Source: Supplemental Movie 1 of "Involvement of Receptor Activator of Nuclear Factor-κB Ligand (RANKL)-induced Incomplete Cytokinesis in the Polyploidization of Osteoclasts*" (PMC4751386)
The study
The authors culture bone marrow-derived macrophages from Fucci double-transgenic mice, treat them with RANKL, the signal that drives osteoclast differentiation, and ask how the cells become polyploid and whether the cell cycle has a part in this.

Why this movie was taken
It is part of the tracking of individual cells after RANKL (150 ng/ml) with M-CSF (60 ng/ml) in a glass-bottom dish at 37 °C. Single panel, fluorescence over phase contrast, Deltavision microscope, 20× objective. Fucci labels nuclei red in G0/G1 and green in S/G2/M. A yellow arrow marks the cell being followed. Images were collected every 5 min, so 320 frames would be about 26.5 h if each frame is one image. No clock or scale bar is visible in the frames examined.

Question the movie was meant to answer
What happens to the marked cell, its nuclei and their Fucci colour over time after RANKL?

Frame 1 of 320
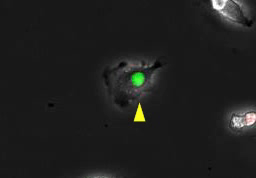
The marked cell is a macrophage precursor under RANKL, and it has already committed to a round of DNA replication. M-CSF keeps such cells alive and dividing, while RANKL drives them toward osteoclasts, the large multinucleated cells that resorb bone. Osteoclasts are known to gain nuclei by fusion of precursors. A precursor could also raise its DNA content on its own, by replicating without mitosis or by entering mitosis and failing to separate its daughters. Following one cell can tell these routes apart.

Fucci reads the cycle through two proteins destroyed at opposite times. In the standard design, a Cdt1 fragment builds up in G0/G1, and a geminin fragment builds up from S phase until APC/C destroys it in late mitosis and G1.

Here the cell has one visible nucleus, strongly positive for the S/G2/M reporter. The signal is confined to a smooth, round nucleus in a flat, spread cell, so it is most likely in S or G2 rather than mitosis; Fucci alone cannot separate those two, nor show ploidy. Its phase-dark edge patches are probably adhesive or thickened protrusions. No neighbour touches it, so fusion is not under way, and a nearby rounded cell carries faint G0/G1 signal, showing that the population is not synchronised.

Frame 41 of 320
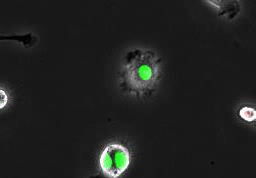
The marked precursor is still in S/G2/M about 3.3 h on, with one smooth, round nucleus that never loses the geminin reporter. The nucleus grows by roughly a quarter in area, which fits continuing replication or G2 but does not measure DNA content. Its ruffles form and withdraw around the margin, probably through actin turnover. The cell ends more compact, with a denser body and short edge fibres. This could be early retraction before mitosis, but it has drawn in and respread before, and its nucleus is intact, so it has not visibly entered.

A neighbour shows that a cell with two nuclei can be in the cycle. Both nuclei carry the S/G2/M reporter while it is spread; how it became binucleate was not seen. At about 2.3 h its ruffled edge and a lobe of the marked cell briefly come together, and within a frame they are apart again, so this first meeting does not lead to fusion. By the end it has rounded, with fine retraction fibres, but its signal still fills two areas split by a dark band. They are most likely its two nuclei pressed together, since one frame earlier it was spread with both intact, rather than mitotic release of the reporter.

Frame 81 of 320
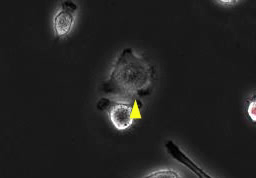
The marked precursor goes through mitosis, starts to divide and then undoes it, so it leaves as one cell. Its geminin reporter is still nuclear at about 4.9 h; one frame later the cell is a sphere and the reporter fills it, so the nuclear envelope has broken down. At about 5.2 h the reporter vanishes as the cell lengthens, as expected when APC/C activates at anaphase. By about 5.3 h a furrow divides the cell into two lobes, which bleb and stay pressed together for the next few frames. At 5.5 h one lobe flattens beside the other, and by 5.6 h a single body is respreading with no sister beside it.

The contractile ring therefore assembled and tightened, and the furrow most likely regressed before abscission. Rapid re-fusion of fully separated sisters is less likely but not excluded. Either way one cell keeps both chromosome sets, and no other cell touches it meanwhile. Phase contrast does not resolve nuclear number. No G0/G1 reporter is visible yet, as expected in early G1, when Cdt1 is still building up.

Division completes elsewhere: one geminin-positive neighbour separates into two small cells. The binucleate neighbour rounds with diffuse geminin at about 4.4 h and is then two reporter-negative cells at the edge of view, so a cell with two nuclei can apparently still divide. By the end a cell, probably one of those daughters, touches the marked cell, but their boundary persists.

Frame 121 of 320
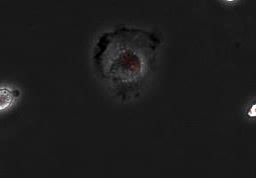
The marked cell has passed into G1 after its regressed division. Its geminin reporter stays absent, while the Cdt1 (G0/G1) reporter rises just above background from about 8.5-9 h and is clear by 10 h, more than three hours after geminin was lost. This lag fits gradual build-up of newly made Cdt1 probe. The signal occupies one central nuclear area, uneven at the end, so one large nucleus and two overlapping nuclei are both possible. Fucci cannot distinguish a pause in G0 from a G1 that leads to another S phase.

The earlier contact ends without fusion. The neighbour crawls round the marked cell's margin with a boundary between them, and from about 7.2 h it moves away with its own outline and its own faintly Cdt1-positive nucleus, leaving the marked cell alone and no larger.

The cell then spreads thinly, and its ruffles shift from one side to another, probably as actin assembly moves around the margin. Phase-bright granules gather near the nucleus, possibly endocytic vesicles or lipid droplets.

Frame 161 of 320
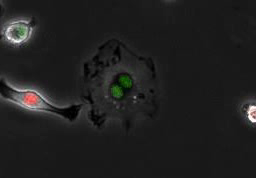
The marked precursor is now clearly binucleate, and it commits to another round of DNA replication, so the G1 it entered was not a lasting G0 exit. Two nuclear areas begin to separate at about 11 h. At about 12.3 h both carry Cdt1 and geminin reporters together, the G1/S overlap, and by 13.3 h geminin dominates in both. The nuclei switch in step and look similar in size, probably because they share cytoplasmic regulators: APC/C-Cdh1 shuts off, sparing geminin, and SCF-Skp2 removes Cdt1. From geminin loss to its return, G1 lasted roughly 7 h at 5 min per frame. Cells here take alternately short and long steps between frames, as if one image in three had been left out, so true durations may be about half as long again. If both nuclei replicate fully, total DNA content will double again.

The regressed division is the likeliest origin of the pair. A geminin-positive cell brushes past near 11.5 h and a G0/G1 neighbour touches near 11.7 h, but the two nuclear areas were already visible, and both neighbours are separate soon after. At the end an elongated G0/G1 cell reaches the marked cell's margin, without visible merging.

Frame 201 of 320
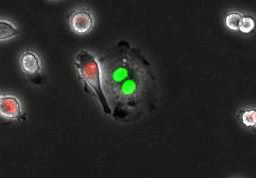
The marked cell is moving further through S/G2 as a binucleate cell. The geminin reporter rises steadily in both nuclei from 13.3 to about 15 h and then stays bright, as expected while APC/C is off and the probe accumulates. The matching rise suggests that the nuclei still share cytoplasmic cell-cycle control, though brightness cannot show how much DNA has been copied. Both nuclei remain smooth and confined, and the cell stays flat with shifting ruffles, so mitosis has not begun.

Contact with neighbours is still not producing fusion. The elongated G0/G1 cell at the margin earlier has withdrawn by about 14.4 h. A geminin-positive cell touches near 16.1 h, and a G0/G1 cell lies alongside by 16.7 h with a clear boundary, yet the marked cell still has exactly two nuclei.

Nearby, a rounded cell with diffuse geminin at 15 h becomes two reporter-negative cells by 15.6 h, and these then separate. Complete division therefore continues under the same RANKL exposure, so any cytokinesis failure is not universal.

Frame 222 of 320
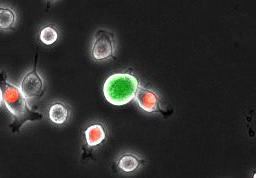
The marked cell enters its second mitosis, this time with two nuclei going in together. Both nuclei still hold geminin separately at about 18.1 h. In the very next frame, by 18.2 h, the reporter has spread, more dimly, through the whole retracting cell, and by 18.4 h the cell is a compact, phase-bright sphere. Both nuclear envelopes have therefore broken down within one frame interval, probably because cyclin B-CDK1 activated throughout the shared cytoplasm. Rounding probably reflects loosened adhesions and a tightening actomyosin cortex.

Geminin persists, so APC/C has not yet destroyed it and the cell has probably not left mitosis. S/G2 lasted roughly 6 h at 5 min per frame. The two chromosome sets may now share one spindle or form a multipolar one, but neither chromosomes nor spindles are resolved.

A G0/G1 neighbour lay against or over the cell from about 17.5 h and dented it during rounding, yet remains a separate cell beside it. Mitotic entry, without visible fusion, explains the loss of two distinct nuclei. Whether cytokinesis succeeds is still open.

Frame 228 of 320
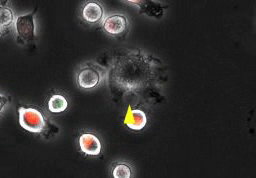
The marked cell starts to divide and then undoes it, so its second mitosis also ends in one cell. Within one frame at about 18.5 h the geminin reporter vanishes, as expected when APC/C activates at anaphase, and a deep furrow pinches the cell into two unequal lobes. At 18.6 h the lobes press together with a boundary still between them; by 18.7 h the boundary is gone and a single oval cell remains, which respreads into one broad, ruffled cell by 18.9 h.

The contractile ring therefore assembled and tightened, but the furrow probably regressed before abscission, perhaps because the midbody was not stabilised. Rapid re-fusion of fully separated sisters is less likely but not excluded. The G0/G1 neighbour had moved away, so it contributed nothing.

If both nuclei replicated fully, the cell keeps the doubled DNA. Nuclear number is not readable without reporter. The same cell has now formed a furrow and lost it in two successive mitoses, which suggests a persistent weakness late in cytokinesis rather than a single accident.

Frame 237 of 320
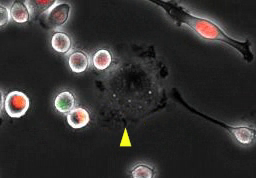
The marked cell settles into early G1 as one cell, so the regressed division has held. By about 19.7 h, more than an hour after geminin vanished, it is broad and thin, with ruffles shifting around its whole margin and no second furrow. This spreading probably reflects rebuilt adhesions and actin protrusion after mitotic rounding. Neither reporter is visible, as expected while APC/C-Cdh1 keeps destroying geminin and Cdt1 probe slowly builds up; after the first mitosis, Cdt1 took about three hours to appear. Nuclear number and ploidy therefore cannot be read yet.

Small rounded cells with faint G0/G1 signal touch its edge repeatedly but keep their outlines. Another cell approaches, then moves off with a long process left pointing back at the marked cell; this is more likely a trailing tail than a fusion bridge, since no merging is visible. Nearby, the geminin-positive round cell meets successive G0/G1 cells without the reporters mixing, so brief contact alone is not enough for fusion here.

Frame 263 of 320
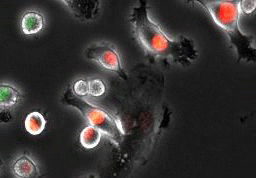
The marked precursor moves on through G1 and is binucleate again after its failed second division. Its Cdt1 reporter rises just above background at about 20.2 h, 1.7 h after geminin vanished and about half the lag seen after the first mitosis; by 21.8 h it outlines two separate, similarly sized nuclei. A larger cell may make more probe, but this is a guess.

Two nuclei entered that mitosis and two are visible now, not four. The simplest explanation is that both chromosome sets shared one bipolar spindle and were split into two larger sets before the furrow regressed. If the cell began diploid and copied everything, each nucleus would now be about 4N, 8N in total. Hidden nuclei remain possible, and DNA was not measured.

At 20.3-20.8 h an elongated G0/G1 neighbour crawls over the marked cell's margin and stretches it; branching strands run between them as they part, but the neighbour leaves with its own nucleus. Another overlaps the margin near 21.2 h and moves off, and one presses against it at 21.8 h, with a bright boundary and no visible merging.

Nearby, the round geminin-positive cell becomes two small reporter-negative cells by 21.5 h, still paired at 21.8 h: apparently another completed division.

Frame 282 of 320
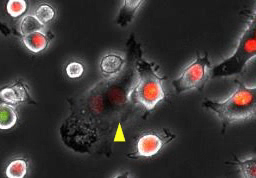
The marked cell remains a binucleate G1 cell about 5 h after its regressed division. Both nuclei keep the Cdt1 reporter, somewhat clearer by 23.4 h, and neither shows geminin, so S phase has not visibly begun. The previous G1 lasted roughly 7 h, so this does not yet indicate lasting arrest. The cell stretches thin at 22.3-22.7 h, then spreads again with a new ruffled lobe, probably by redirecting actin assembly. G0/G1 neighbours press on its margin throughout, but their boundaries persist and it still has two nuclei.

A large neighbour with at least three bright, G0/G1-positive nuclei comes up to the marked cell's margin near 22.2 h and moves away again without visible merging. It could have arisen by fusion or failed division; its history was not seen. Its stronger Cdt1 signal may reflect a longer stay in G0/G1.

Other cells still cycle normally: one geminin-positive cell dims and becomes two reporter-negative cells by 22.7 h, and a rounded cell probably crosses G1/S, going from Cdt1 through overlap to geminin within about an hour.

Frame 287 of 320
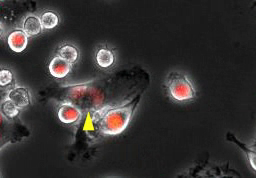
The marked cell stays a binucleate G1 cell while a G0/G1 neighbour makes a closer, more active contact than earlier ones. From about 23.5 h this neighbour pushes a thin protrusion against the marked cell, and it widens into a ruffled fan. By 23.8 h its body has moved up behind the fan and lies along the marked cell's margin, as in crawling led by actin assembly. This could precede fusion, but its bright rim persists and its strongly Cdt1-positive nucleus stays in its own cell body. A smaller G0/G1 cell presses on the other side, also without merging.

The marked cell's ruffled lobe fills with phase-bright vesicles at 23.5 h, which dwindle as that side retracts and a new lobe extends opposite. They are probably macropinosomes; M-CSF is known to drive such uptake in macrophages. Its two nuclei draw together and look brighter, perhaps only because the narrowed cell is thicker. Geminin is still absent.

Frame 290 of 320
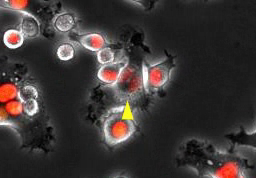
The marked cell is now in contact with three G0/G1 cells, yet it has not visibly fused with any of them. The neighbour that had reached out with a fan pulls it in and rounds up by about 23.9–24 h, so that advance did not lead to merging. It keeps a ruffled edge facing the marked cell and begins to flatten again. A second cell presses on one flank, and a third meets the opposite flank at 24 h, partly because the marked cell extends toward it. Bright boundaries persist, and each neighbour keeps its own nucleus.

Within 5–10 min the marked cell withdraws its long processes and sends out new ruffled lobes, probably through rapid actin turnover and loss of old adhesions. Phase-bright vesicles reappear in these lobes and are mostly gone by 24.1 h, which supports macropinocytosis.

Its two nuclei are distinct at 24 h, then partly overlap. They still carry dim Cdt1 and no visible geminin 5.6 h after the regressed division, so G1 continues, still within the length of the last one.

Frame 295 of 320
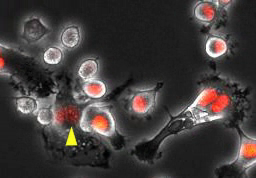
The marked cell frees itself from a tight cluster without gaining a nucleus. At about 24.2 h a small G0/G1 neighbour lies against it, so that three nuclei sit close together. The neighbour's nucleus stays in its own bright-edged body, and by about 24.3 h that cell has rounded up separately while the marked cell, still binucleate, shifts away. It then spreads a broad lamella beside the neighbour below. Phase-bright vesicles appear there and have mostly gone by 24.5 h, again fitting macropinocytosis.

Its nuclei lengthen during the crowding, become rounder as it spreads, then press together, probably because cytoskeletal forces and cell thickness change. They keep dim Cdt1 and no visible geminin six hours after the regressed division, nearly the length of the previous G1.

The neighbour below may be entering S phase, with weak geminin alongside Cdt1. Nearby, a large cell whose Cdt1 signal looked like one mass resolves into two nuclei, probably by uncovering an overlap.

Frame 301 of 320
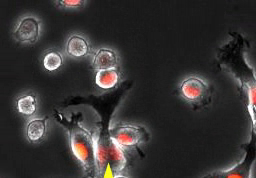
The marked cell squeezes past a neighbour and comes out on its other side, still binucleate, so even very close contact ends without visible fusion. At about 24.7 h its two dim nuclei press against the neighbour's bright one, looking almost like a trinucleate cell. By 24.8 h the two have exchanged sides, and the neighbour leaves with its own nucleus and outline. Whether the marked cell passed over or under it is not resolved.

The marked cell's body follows its vesicle-rich leading lamella, while the membrane behind stays spread and thins to a stalk with a dark fan at its end by 25 h. Actomyosin probably pulls the body forward while the rear remains adherent. Another G0/G1 cell then touches its flank with a boundary intact.

Both nuclei keep dim Cdt1 without visible geminin, 6.5 h after the regressed division, close to the roughly 7 h of the previous G1. The passed neighbour still shows both reporters, supporting its G1/S transition, so contact has not synchronised the two cells.

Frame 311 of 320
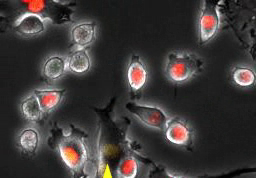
The marked cell leaves G1 for a third round of DNA replication, still binucleate. Both nuclei carry only dim Cdt1 until about 25.3 h. Geminin becomes evident alongside it by 25.6 h, and by 25.8 h the two reporters approach balance as Cdt1 fades. This matches the earlier G1/S crossing, with the pair again switching in step, presumably through shared cytoplasm. This G1 lasted about 7 h, as long as the one before, so neither failed division imposed a lasting arrest, despite RANKL. If the cell began diploid and copied everything each time, completing this S phase would take it from 8N to 16N without fusion.

A G0/G1 neighbour crawls across the marked cell's stalk and leaves by about 25.7 h with its own nucleus and boundary. A third, dim nucleus beside the pair then shows Cdt1 without obvious geminin; this mismatch suggests a separate overlapping cell, probably the elongated one that lies apart by 25.8 h. The earlier dual-reporter neighbour still shows strong Cdt1, so its crossing is slower or stalled.

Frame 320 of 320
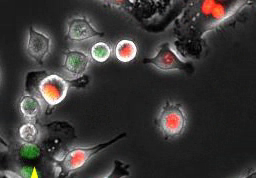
The marked cell completes its switch into a third S phase, and the movie ends with it still binucleate. Both nuclei lose the remaining Cdt1 signal between about 26.2 and 26.3 h, while geminin brightens through 26.6 h, as expected with SCF-Skp2 removing Cdt1 and APC/C-Cdh1 off. The pair again switches together. The fully visible nucleus covers about a third more area than each nucleus did early in the previous S phase. This fits a larger chromosome set in each nucleus, though flattening would also enlarge it. The cell partly leaves view, but the G0/G1 neighbour at its margin keeps its own boundary and nucleus.

Over the whole record, this cell gained its second nucleus through one furrow regression and kept two through another, with no visible fusion. Its ploidy remains inferred, and this S phase is unfinished.

Elsewhere, several small cells with little reporter gain faint geminin, suggesting S-phase entry. The dual-reporter neighbour remains mixed, so it is slow or stalled. A large neighbour shows at least four strongly Cdt1-positive nuclei without geminin, consistent with G0/G1; whether it formed by fusion was not seen.

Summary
RANKL drives macrophage precursors toward osteoclasts while M-CSF keeps them dividing. Fucci reports the cycle through Cdt1 probe in G0/G1 and geminin probe in S/G2/M. At 5 min per frame, the marked cell begins with one visible, geminin-positive nucleus. It rounds up for mitosis at about 5 h and loses geminin at 5.2 h. A furrow then splits it into two lobes, but by 5.6 h they have become one respreading cell. Cdt1 appears from about 8.5 h, and two nuclear areas separate from about 11 h.

Both nuclei cross G1/S together at 12.3–13.3 h, presumably through shared cytoplasmic regulators, and enter mitosis together by 18.2 h. At 18.5 h geminin vanishes and a deep furrow forms. By 18.7 h the furrow has regressed, leaving one cell. Cdt1 returns sooner this time, from about 20.2 h, and two nuclei are clear by 21.8 h. Despite many contacts the cell does not visibly fuse, and both nuclei enter S phase again at 25.3–26.3 h. Some neighbours divide completely, apparently including a binucleate one, while other large cells carry several Cdt1-positive nuclei. Cells move alternately less and more between frames, as if one image in three had been left out, so true durations may be about half as long again.

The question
The marked cell becomes binucleate through one visible furrow regression and stays binucleate through a second. Its nuclei go from geminin to no reporter, Cdt1, overlap and geminin, twice, and the pair switches in step. The movie answers clearly for Fucci sequence and final nuclear number: frame 1 (one nucleus), 161 (two, geminin), 237 (no reporter), 290 (two, Cdt1) and 320 (two, geminin). The furrows are seen at frames 64–67 and 223–224, with single cells at 68 and 225. It answers only partly how the cell becomes polyploid: very rapid re-fusion of sisters cannot be excluded, and DNA was not measured. One cell cannot show how common this route is or whether fusion follows.

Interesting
1. Two nuclei enter the second mitosis and two emerge. Both chromosome sets probably shared a bipolar spindle, so each nucleus would hold more DNA without nuclear number rising. Early in the last S phase a nucleus covers about a third more area than at the same point one cycle before, which agrees, though flattening could contribute. Tetraploid cells in other work can cluster extra centrosomes and avoid multipolar mitosis, with help from p53 (PMC3208627). Confidence is moderate, because hidden nuclei are possible. Live histone and tubulin markers, centrosome counts and DNA measurement per nucleus would test this.

2. Failed division does not impose a lasting arrest. The two G1 phases are equally long, about 7 h each at 5 min per frame, and both end in S phase. These precursors may tolerate extra centrosomes or DNA by restraining p53–p21 or Hippo signalling. Re-entry is certain for this cell; the mechanism is a guess. Tracking many cells with p21 and YAP readouts, with and without RANKL, would test it.

3. The cycling cell repeatedly touches G0/G1 neighbours, even squeezing past one, without visible fusion, whereas nearby multinucleated cells show strong Cdt1. Fusion competence may require cell-cycle exit; osteoclast progenitors are reported to arrest before differentiating (PMC5000689). Confidence is low: those cells' histories are unseen. Mixing differently labelled precursors, comparing DC-STAMP levels with Fucci state, and inhibiting CDK4/6 would test it.

